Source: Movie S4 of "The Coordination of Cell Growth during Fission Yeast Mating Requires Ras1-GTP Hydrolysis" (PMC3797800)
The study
The authors alter the small GTPase Ras1, or its GTPase-activating protein Gap1, in Schizosaccharomyces pombe and test what this does to pheromone signalling and to growth during the mating response.

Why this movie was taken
It is one of a set of four filmed the same way (wild type, cells lacking Gap1, Ras1 G17V, Ras1 Q66L). This one shows cells whose own ras1 gene was replaced by Ras1 Q66L; the equivalent human mutation, Q61L, prevents GTP hydrolysis. The strains also lack cyr1, so they respond to pheromone without starvation and divide at a smaller size, and carry lacZ at the sxa2 locus. Cells sit on a minimal-medium agarose pad with 10 µM pheromone at 29°C. Single panel, transmitted light (bright field), no fluorescent marker. One image every 15 min; 59 frames, so about 14.5 h if none are missing. No clock or scale bar is visible in the first and last frames.

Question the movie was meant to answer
How do the shape, growth and condition of Ras1 Q66L cells change over time in pheromone?

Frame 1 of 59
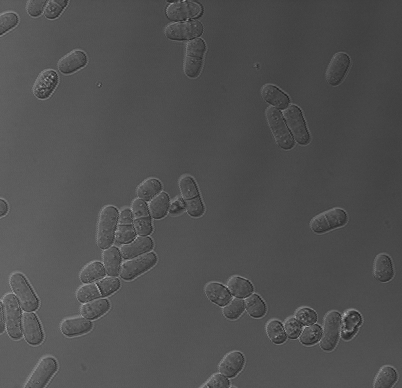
These are fission yeast, walled rods that normally grow at their tips, divide by building a septum across the middle, and then separate. Ras1 is a membrane GTPase that is active when bound to GTP; Gap1 helps it hydrolyse GTP and switch off. From other work, pheromone binding to its receptor signals through a G protein and, together with Ras1, activates the Byr2-Byr1-Spk1 MAP kinase cascade, which promotes G1 arrest and mating genes. Ras1 also acts through Scd1 on Cdc42, which directs polarized growth, so a responding cell extends a mating projection (shmoo) toward a partner. Here Q66L should hold Ras1 in its GTP form, and the pheromone is supplied throughout the pad, probably as P-factor to M cells. Losing Sxa2, which degrades P-factor, would help the stimulus persist. The test is whether cells can still polarize and stay healthy when Ras1 cannot switch off.

At the start, the population still looks vegetative: most cells are short, smooth-ended rods, as expected without cyr1, and several carry medial septa or lie as freshly divided pairs. No clear projection is visible. A few cells are already granular or shrunken, probably dying or dead, so some loss of viability precedes any visible mating response.

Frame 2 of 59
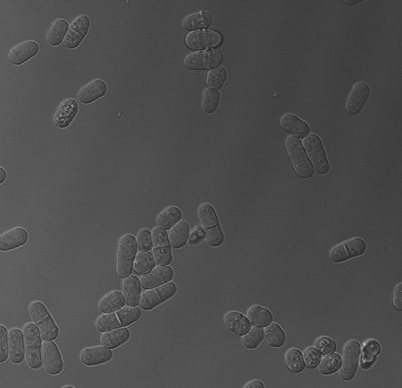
The cells are still completing division cycles, with no visible mating response yet. Two rods that lacked a clear septum, one in the large cluster and one in the group beside it, now have a line across the middle, so within about 15 minutes they have begun building a visible division wall, presumably as the actomyosin ring constricts and guides glucan synthesis. Other cells are further along: a septated cell in the large cluster and another at the end of the upper chain have each split into two daughters, whose new ends are rounding. From other work, glucanases dissolve the primary septum and turgor then pushes the new ends outward.

This does not yet argue against pheromone signalling, because the arrest acts in G1 and cells already past that point would finish dividing. Tips remain smooth, with no projection. The granular and shrunken cells have not recovered, and I see no clear new deaths.

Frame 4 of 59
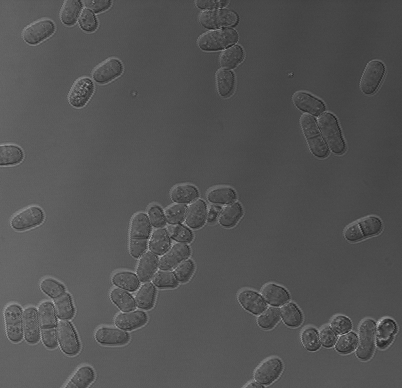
The population is still finishing division cycles, and the speed of the last steps is now visible. The rod in the lower-left group whose septum first appeared in frame 2 has separated, as has a thinly septated cell low in the large cluster, so septum to daughters takes roughly 30 minutes or less. At least four other septated cells have also split. Several daughter pairs hinge apart into a V rather than staying in line, probably because the side wall gives way on one edge first while turgor rounds the new ends.

Three rods, one each in the large cluster, the lower-left group and the right-hand trio, have built new septa. These cells had presumably already passed the G1 point where pheromone can arrest them, so any arrest should show first in the newborn daughters. Those remain short and smooth-ended, with no projection. Locked Ras1 signalling has therefore not blocked septation or separation so far. I see no clear new deaths.

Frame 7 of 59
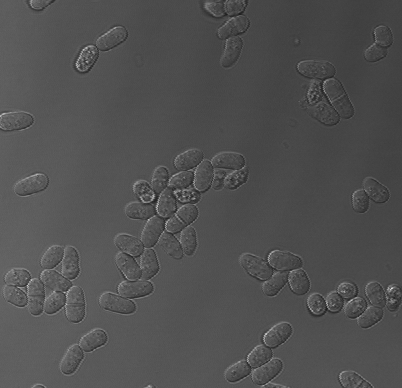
The population now begins losing cells while its survivors keep cycling. In the right-hand trio, the septated rod separates and both daughters look intact at first, but within one 15-minute step the upper one turns coarse and granular, with material spilled beside its junction with the sister. Released contents mean lysis: the wall and membrane probably failed under turgor, perhaps at the newly exposed end. Three cells in the large cluster also become coarsely granular, at least one showing coarsening a frame earlier; without visible leakage, these could be dying by another route.

Locked Ras1 could favour lysis by misdirecting Cdc42-dependent wall remodelling, but no projection precedes these deaths, and background fragility or imaging stress remain possible. Elsewhere, division continues: the lone rod at upper right has split into a V, the lower-left septated cells have separated, and new septa form in both groups. Several newborns lengthen as smooth rods, so clear arrest or shmooing is still absent.

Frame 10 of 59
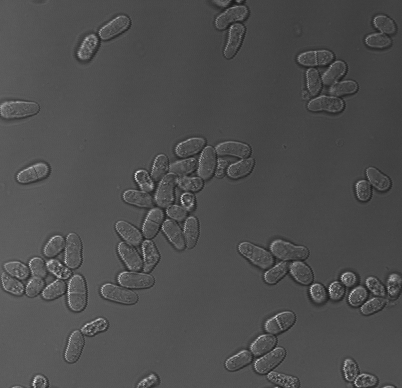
Collapse is spreading while division continues, and several collapses come soon after separation. A septated rod at the lower right edge splits and both daughters are coarsely granular by this frame; a newborn in the large cluster also turns granular within about 30 minutes of splitting. The central cell of the lower-left group is a newborn too, just separated and still smooth at frame 7, and it shrinks and turns coarse in the next 15-minute step. Fresh end walls may be weak points. Division cannot be the only trigger, though, because a cell of the right-hand group that shows no septum also turns coarse for about 30 minutes.

That cell is smooth again by this frame, and the texture also fades in others, including the leaking cell beside the right-hand trio. In the leaking cell this may be contents dispersing after death, but one cell I counted as dying in the large cluster now looks smooth and full-sized, so texture alone is not proof.

Other cells still build septa, though one in the lower-left group has kept its septum for 45 minutes, longer than earlier ones. A few survivors now taper toward one end, possibly the first biased tip growth in pheromone, but none has a definite shmoo.

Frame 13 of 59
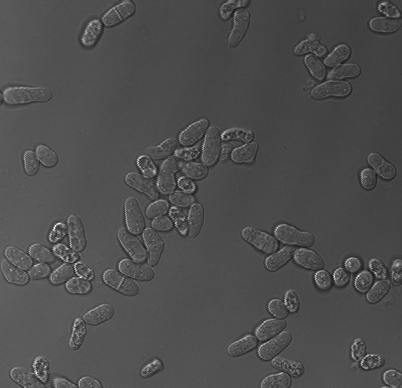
Survivors now begin polarized growth of the kind expected from pheromone, while deaths continue. In the large cluster, one rod narrows into a blunt extension within about 30 minutes and a neighbour's tapered end becomes a distinct neck. The bottle-shaped cell of the right-hand group slightly lengthens its narrow end. These are probably early shmoos, so locked Ras1 still permits Cdc42-directed growth at a restricted site.

Division is now more clearly linked to lysis. The septated rod in the upper-right group collapses within one 15-minute step and spills its contents. The lower-left cell with the slow septum finally splits, and one daughter is already shrunken and granular; near the lower chain, a newborn shrivels about 30 minutes after separating. A weak division wall fits, but unseptated cells also fail.

New septa still form, so arrest is not uniform. A granular cell in the lower-left pair turns smooth and fuller as its sister becomes granular; this could be recovery, or contents dispersing inside a dead cell.

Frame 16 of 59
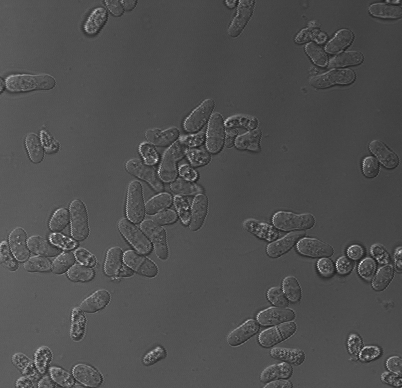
Lysis around division now accounts for several losses, while unseptated survivors keep polarizing. In the right-hand group, a septated rod turns coarse and shrinks within one 15-minute step before it can separate. At the base of the large cluster, a septated rod splits, then one daughter spills its contents at the junction. One cell of the left-hand pair, a daughter about an hour old with no septum of its own, also collapses with a little material beside it.

The granular state can be brief. The shrivelled newborn near the lower chain is smooth and full again one frame later, and its sister repeats the sequence, as does one cell of the right-edge pair. In the lower-left group, a small cell that was coarse for about 45 minutes is also smooth and larger by this frame. This could be temporary water loss and recovery, or dead cells equilibrating with the medium; renewed growth would distinguish them.

Several necked cells in the large cluster lengthen modestly, so polarized growth persists, while new septa show that arrest remains incomplete.

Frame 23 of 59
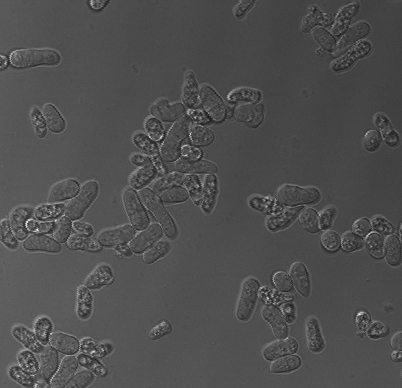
Death around division is now overtaking the population, although survivors can still polarize. In the lower chain, the septated rod splits and one daughter shrivels at once; a rod above it builds a septum, then within about 30 minutes both halves are coarse, shrunken remains. A rod in the right-hand group and one in the large cluster also divide and each has a shrivelled daughter. These events strengthen the case that the wall fails during septum cleavage, when glucanases expose new ends to turgor.

That is not the only route: the tapered cell in the right-hand group and the top rod of the large cluster collapse without a visible septum, the latter into a narrow, pointed form, and the smooth sister in the left-hand pair collapses at frame 19 and stays coarse. Polarized growth may thus also strain the wall, probably through misdirected Cdc42 activity.

Collapse can be survived, however. The newborn above the lower chain that shrivelled at frame 13 and then refilled now tapers and lengthens by roughly a quarter between frames 16 and 20, so its membrane must have stayed intact or resealed. The other cell of the left-hand pair refills one frame after its collapse. The surviving daughter in the lower chain also extends a tapered end over roughly 90 minutes. Beside the collapsed top rod, a smooth rod carries a faint septum from about frame 19 and does not separate.

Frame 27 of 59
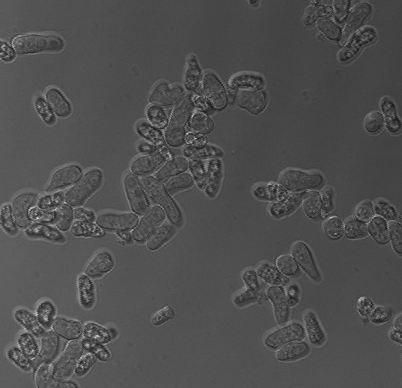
Pheromone-directed growth itself now precedes a collapse. A smooth rod low in the left arm of the large cluster (the former lower-left group) narrows to a pointed end over about 45 minutes, then turns coarse and shrinks within one 15-minute step, without a visible septum. Persistent Ras1-GTP probably drives Cdc42-dependent growth at one site faster than the wall there is reinforced, so the projection may fail under turgor; no leak is seen, so this remains a guess.

Division is still dangerous: the septum of the left-hand rod of the lower chain, faint at frame 23, is clear by frame 25, then in one step the halves bend apart and turn coarse, with material spilled at their junction, and both shrink. This leak at the cleaving septum is direct support for wall failure there. Polarization alone is not immediately lethal, since the tapered cell above, itself collapsed and refilled near frame 13, keeps lengthening into a narrow projection and stays smooth.

Several shrivelled cells, including the pear-shaped one below the large cluster, refill and smooth without clear growth so far. Passive re-equilibration is possible, but the tapered cell shows that refilling can also be recovery. Some of the lower-chain material I called shrunken remains has also partly refilled, so shrinkage was not its final state.

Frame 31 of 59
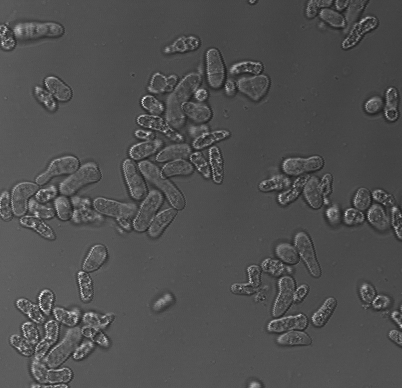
Projection growth and collapse now run side by side, with the living population shrinking. In the left arm of the large cluster, the upper smooth rod draws one end into a distinct neck within about an hour, the clearest shmoo-like form so far. This cell was itself coarse and shrunken around frames 11 to 13, so a cell can collapse, refill and still polarize. The upper smooth cell of the right-hand group also narrows toward one end. Locked Ras1 therefore still permits growth focused at one site, presumably through Scd1 and Cdc42.

Other cells fail abruptly. In the bottom left group, two smooth neighbours turn coarse one after the other, each within a 15-minute step, while the long rod between them stays smooth. In the lower right-hand group, the upper of two stacked rods turns coarse at frame 30. A notched, two-lobed cell in the upper large cluster shrinks into two granular lobes in the last step. Such staggered failure suggests cell-by-cell loss of wall or membrane integrity rather than one shared shock.

The upper rod of that cluster still shows the septum it has had for about three hours, so this is stalled separation rather than a new division. A lone rod near the field edge now holds several large round bodies, probably enlarged vacuoles. The refilled pear-shaped cell has not clearly grown.

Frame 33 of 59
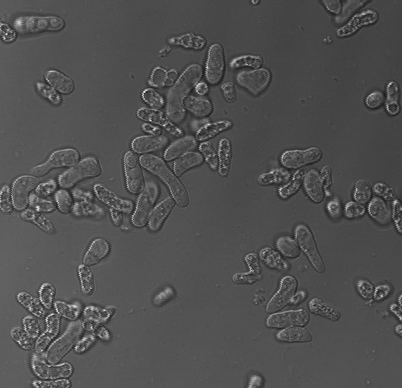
One cell keeps building a mating projection while a neighbour in the same arm of the large cluster collapses, so neither response nor failure is uniform. The necked rod in the left arm draws its projection out into a longer, thinner tube over these 30 minutes while its body stays smooth. Growth is therefore still confined to one tip, probably by a stable Cdc42 zone downstream of Ras1, even though Ras1 should remain GTP-bound.

Nearer the middle of the cluster, a blunt, smooth rod stays intact for the first 15 minutes, then turns coarse and narrow in the next step. It shows neither a clear septum nor a pronounced neck beforehand, so sudden volume loss does not require either; a small membrane or wall defect could suffice, but no leak is visible. Such a loss need not be final: the stacked rod of the lower right-hand group that turned coarse at frame 30 is smoother and fuller by this frame.

The septated upper rod has still not separated more than three hours after its septum became visible, far slower than the early divisions, and remains smooth. The septum alone is therefore not harmful; cleavage would be the riskier step. Most already granular cells show no renewed growth.

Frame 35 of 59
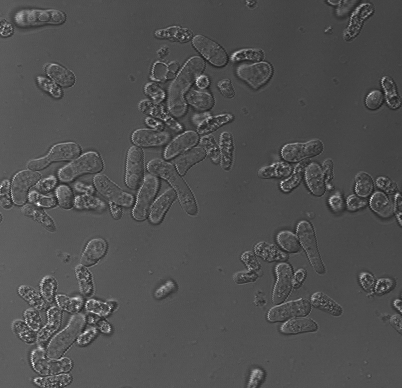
The main event is a reversal: the blunt rod near the middle of the large cluster, which had turned coarse and narrow at frame 33, becomes smoother and wider over the next 15 minutes and looks full by this frame. Volume loss here can be brief, so the cell probably lost water and then took it back. Either the membrane stayed or became intact enough to restore turgor, or a dead cell passively equilibrated. Recovery is the likelier reading, because other cells that refilled earlier have gone on to grow projections, but renewed growth of this rod would be needed to show it.

Elsewhere, polarized growth continues slowly. The necked rod in the left arm keeps its projection, and the long tapered cell of the lower right-hand group lengthens slightly, consistent with growth zones held in place by Cdc42. The upper septated rod swings sideways but still has not separated, so it has yet to meet the stress of cleavage. I see no definite new lysis, while most granular cells remain without growth.

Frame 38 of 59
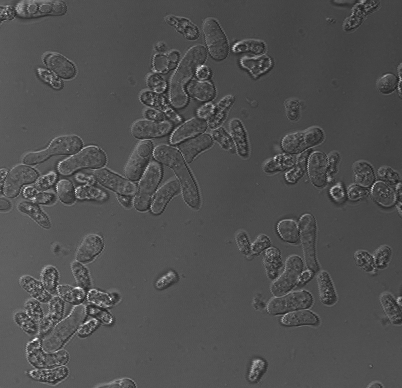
Another enlarged, polarized cell suddenly loses turgor while the slow shmoos keep growing. The broad cell with one pointed side, next to the top of the large cluster, stays smooth for 30 minutes, then shrinks and turns coarse within one 15-minute step. Its sides sink in but its point remains, as expected if an elastic wall recoils when internal pressure drops, probably through a small membrane or wall breach. It shows no septum and no visible leak, so cleavage is not needed, and refilling could still follow.

A short rod at the bottom of the lower right-hand group also turns granular, but is smooth again one step later, another brief volume loss. The necked rod in the left arm and the long tapered cell lengthen slightly, so growth stays confined to chosen tips, presumably by Cdc42. The upper rod still holds its septum more than four hours after it became visible, so separation is stalled, perhaps because the arrested cell does not start glucanase-driven wall cleavage.

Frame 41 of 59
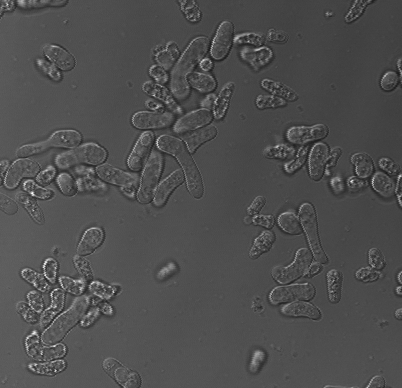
The surviving cells spend this interval in slow polarized growth, with no definite new collapse. The necked rod in the left arm extends its projection further over 45 minutes while its body stays smooth, and its neighbour narrows slightly at one end. In the lower right-hand group, the long tapered cell lengthens a little more, and the two-lobed rod beside it draws its upper end into a bent, narrower lobe. The left-hand cell that collapsed at frame 16 and refilled is now about a fifth longer than it was then, so it too recovered. Growth that stays at chosen tips suggests that Cdc42 zones remain stable even with Ras1 probably locked to GTP.

The granular cells, in contrast, show no growth. Several pivot or drift away from neighbours, including the rod beside the tapered cell, as passive bodies would. The pointed cell near the top of the large cluster has not clearly refilled, which favours lasting damage, though it does not prove death. A cell entering at the lower edge contains several large round bodies, probably enlarged vacuoles.

The upper rod still has not separated more than five hours after its septum became visible, strengthening the case for stalled cleavage.

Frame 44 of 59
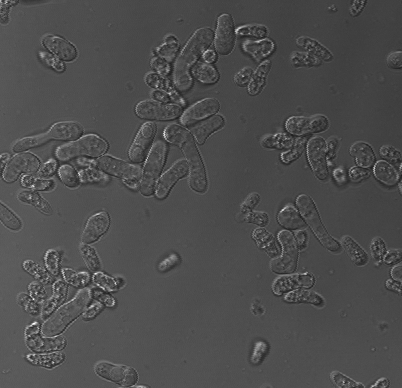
Two more survivors fail one after the other while the established projections keep growing. At the bottom of the lower right-hand group, the upper of two stacked smooth rods turns coarse and granular within one 15-minute step, and its lower neighbour is clearly coarse one step later. Neither showed a clear septum or sharp projection first, so cleavage is not required; a small membrane or wall breach is likely, but I see no leak. Both had turned coarse briefly once before and refilled, so they may have been carrying a weak point. In the upper rod one end stays smooth and is set off by a partition, perhaps a septum or a large vacuole. The oval cell near the top of the large cluster also becomes grainier with little shrinkage, so its fate is less certain.

The necked rod in the left arm lengthens its projection again and stays smooth, so its growth site, presumably marked by Cdc42, persists. The long tapered cell lengthens by roughly 5%. The pear-shaped cell below the large cluster, refilled long ago, begins to bulge at its free end, which suggests that it too is resuming growth. The two-lobed rod mainly pivots. The upper rod of the large cluster still has not separated, consistent with stalled cleavage.

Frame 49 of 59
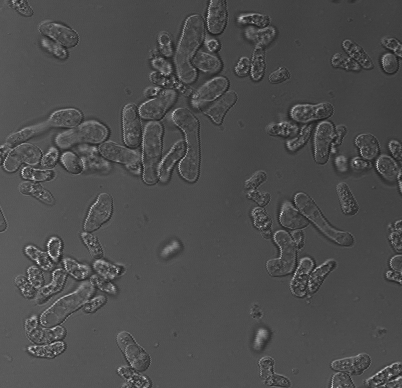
The surviving cells continue slow polarized growth, and I see no definite new lysis or separation over these 75 minutes. The clearest change is renewed growth of the pear-shaped cell below the large cluster: the bulge at its free end extends into a blunt, narrower tip, and the cell becomes about 12% longer and exceeds any length it had before. A cell that shrank at frame 19 and refilled was therefore alive, and could place a new growth zone after hours without growth.

The long tapered cell of the lower right-hand group also lengthens by roughly 10%: its narrow end extends, bends outward and finishes in a rounded tip slightly broader than its neck. Its growth zone has therefore probably widened or shifted, as could happen if a Cdc42 patch moves along the tip while Ras1 stays GTP-bound. The necked rod in the left arm keeps its long projection and stays smooth, but part of it leaves focus, so any added length is uncertain.

The two stacked cells that failed by frame 44 pivot together yet stay coarse, which favours lasting damage over brief water loss. Other granular bodies also drift without growing.

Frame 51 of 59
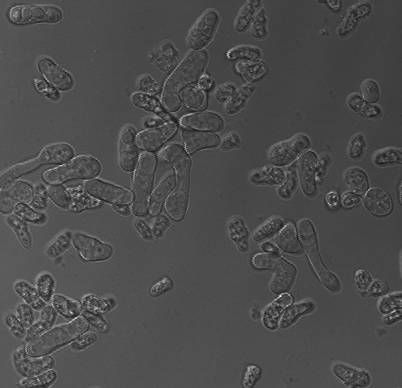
The surviving cells show little new growth and no definite lysis or separation in these 30 minutes; instead, most of the field moves and settles. Neighbours swing to new positions mainly in the last 15 minutes, living and granular cells alike, so the pad or its liquid layer probably shifted.

With the necked rod in the left arm now sharply focused, its body tapers into one continuous, smooth projection, evidence that this cell has sustained a single growth axis, presumably set by Cdc42, without visible failure. The long tapered cell keeps its narrow neck and rounded, slightly broad tip and gains little length. The two-lobed rod and pear-shaped cell present different outlines after turning, so their altered shapes in this step are not new growth; the pear-shaped cell's recent extension now shows as a separate knob.

The body that had been blurred between the clusters comes into focus as a granular rod, resembling the other non-growing cells. The lone rod with several large round bodies, which had drifted out of the field, returns with them still in place. Bodies that last for hours in a cell that has not visibly mated are probably enlarged vacuoles rather than spores. Survivors persist, then, among many probably dead cells.

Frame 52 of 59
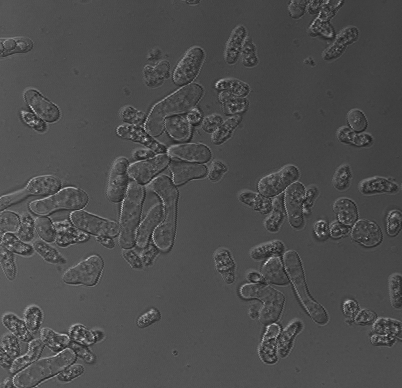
The surviving cells hold their polarized shapes over this 15-minute step, with no definite new growth, separation or lysis. The whole field shifts together, so changed positions here are not cell behaviour. The long tapered cell of the lower right-hand group keeps the same neck and rounded tip, with no clear gain in length, and the large rods of the main cluster stay smooth and full. Their walls are therefore still containing turgor, while any Cdc42-directed growth is too slow to detect at this interval.

The necked rod keeps a continuous projection, but its body looks slightly more speckled. Without shrinkage, this could be focus or vacuole movement rather than the start of collapse. The pear-shaped cell turns to show a three-cornered outline as its granular neighbour drifts away; one corner is the knob it grew in the last two hours, now seen from another side. Most granular cells remain shrunken, as expected if their loss of integrity is permanent.

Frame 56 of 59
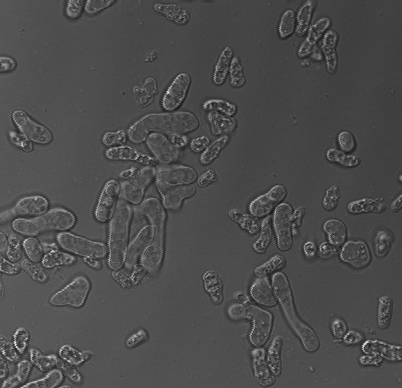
The surviving cells keep growing over this hour, and growth now appears at more than one site in a single cell, with no definite new lysis or separation. The wedge-shaped cell at the side of the large cluster has one even edge at frame 52; a notch then forms and a second rounded lobe stands out by this frame. It does so without shrinking and while the smooth rod beside it keeps its shape, so a second growth site is likelier than rolling. In other work, active Ras1 spreads over the whole cortex in cells lacking Gap1 (PMC6070293), which would make competing Cdc42 sites easier to form.

Other cells keep one axis. The long tapered cell of the lower right-hand group lengthens by about 7% and its rounded tip stays broad, and the refilled left-hand cell lengthens by about 9%. The rounded cell in the group to the right of the tapered cell loses its even outline within 30 minutes and becomes lobed, without the abrupt shrinkage of earlier collapses; this could be growth at several weak sites, partial turgor loss, or rolling.

The upper bent rod of the large cluster swings sideways but stays full. The granular cells pivot or drift without growth, consistent with lasting loss of viability.

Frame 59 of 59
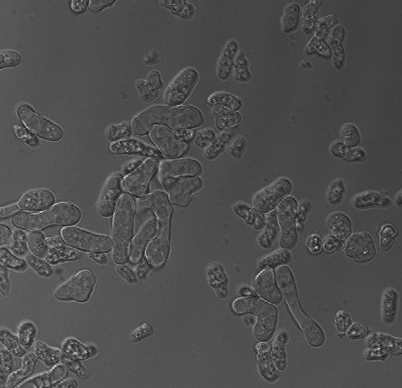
The surviving cells end the movie turgid, misshapen and in part still growing, with no definite new lysis or separation over these 45 minutes. The left-hand cell that collapsed at frame 16 lengthens by about 15% in this interval alone and is now a bent rod roughly 1.8 times as long as when it refilled, so recovery from collapse can be complete. The long tapered cell keeps its neck and broad tip without measurable lengthening. As focus improves in the large cluster, its smooth rods prove enlarged and bent, and one carries two blunt lobes on the same side that were already present at frame 56. Two lobes suggest that more than one Cdc42 site has been active, or that one site moved, although the necked cells show that a single axis is also possible.

The right-hand cell I called increasingly lobed is now more even in outline, so rolling or focus probably contributed to that change.

Granular cells remain shrunken and do not grow. Overall, Ras1 Q66L permits polarized growth in pheromone, but many cells collapse, often around division; without the companion movies, this one cannot assign the deaths to Ras1-GTP.

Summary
In fission yeast, pheromone acts with Ras1 through the Byr2-Byr1-Spk1 MAP kinase cascade to promote G1 arrest, while Ras1 acts through Scd1 and Cdc42 to direct growth of a mating projection. Q66L should hold Ras1 in its GTP form. At first the cells stayed vegetative: short rods built septa and separated, often within about 30 minutes. Cells began to collapse from about 1.5 h (frame 7). Many failed during or soon after division, a few with spilled contents, and others without a septum. Some collapsed cells refilled within 15 to 45 minutes and went on to grow. By 3 h (frame 13) some survivors were tapering or necked. Divisions became scarce over the next few hours, consistent with gradual arrest, while surviving cells enlarged. By 8 h (frame 33) a definite projection had formed, and growth continued slowly amid sporadic collapses until about 10.75 h (frame 44). I saw no definite new collapse after that, and some cells were still growing at the end. At 14.5 h, large, bent, necked or lobed turgid cells lay among many shrunken, granular ones, most of them probably dead.

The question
Ras1 Q66L cells changed from short rods (frame 1) to a mixture of collapsed cells and enlarged, misshapen survivors (frame 59). Polarized growth remained possible but slow: the long tapered cell lengthened roughly 1.7-fold between frames 33 and 59. Some survivors kept one axis, whereas others became bent or lobed, and one added a second lobe between frames 52 and 56. A few held large round bodies, probably enlarged vacuoles. Condition worsened from frame 7, and frames 13, 23 and 33 show many granular, shrunken cells. Texture alone cannot establish death, because several collapsed cells later grew. The movie shows shape and growth clearly but cannot by itself attribute the collapses to Ras1-GTP. In the companion movies, the few wild-type cells extend one smooth projection and none collapses in 40 frames, whereas cells lacking Gap1 and Ras1 G17V cells also collapse and become misshapen. That points to unrestrained Ras1, although the wild-type sample is very small.

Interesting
First, collapse is survivable. Both cells with the clearest projections, the long tapered cell and the necked rod, had turned coarse and shrunken near frames 11 to 13 and refilled. The left-hand cell that collapsed at frame 16 later grew about 1.8-fold, and the pear-shaped cell that shrank at frame 19 made a new tip from about frame 43. Membrane resealing and regained turgor is the likely route. I am confident of recovery but not of the mechanism. Faster imaging with propidium iodide and a cytosolic marker would test whether the membrane opens.

Second, the long tapered cell grew a narrow neck and then a broader tip (frames 44 to 59). Its Cdc42 zone may have widened after the projection began, or wall stiffness may have changed. I am confident of the shape but not the cause. Imaging active Cdc42 with a CRIB reporter, alongside a wall-synthase marker, would test this.

Third, collapse often came at or just after separation, once with material spilled at the cleaving septum (frame 26), while one rod kept a septum unseparated for more than five hours (about frames 19 to 42) and stayed full. Separation may be a weak step in these cells. The association is moderate and uncounted, and the held septum may be part of the pheromone response, since a similar line persists in a wild-type cell. Osmotic support with sorbitol, septum staining, and death counts in the companion strains and without pheromone would test it.

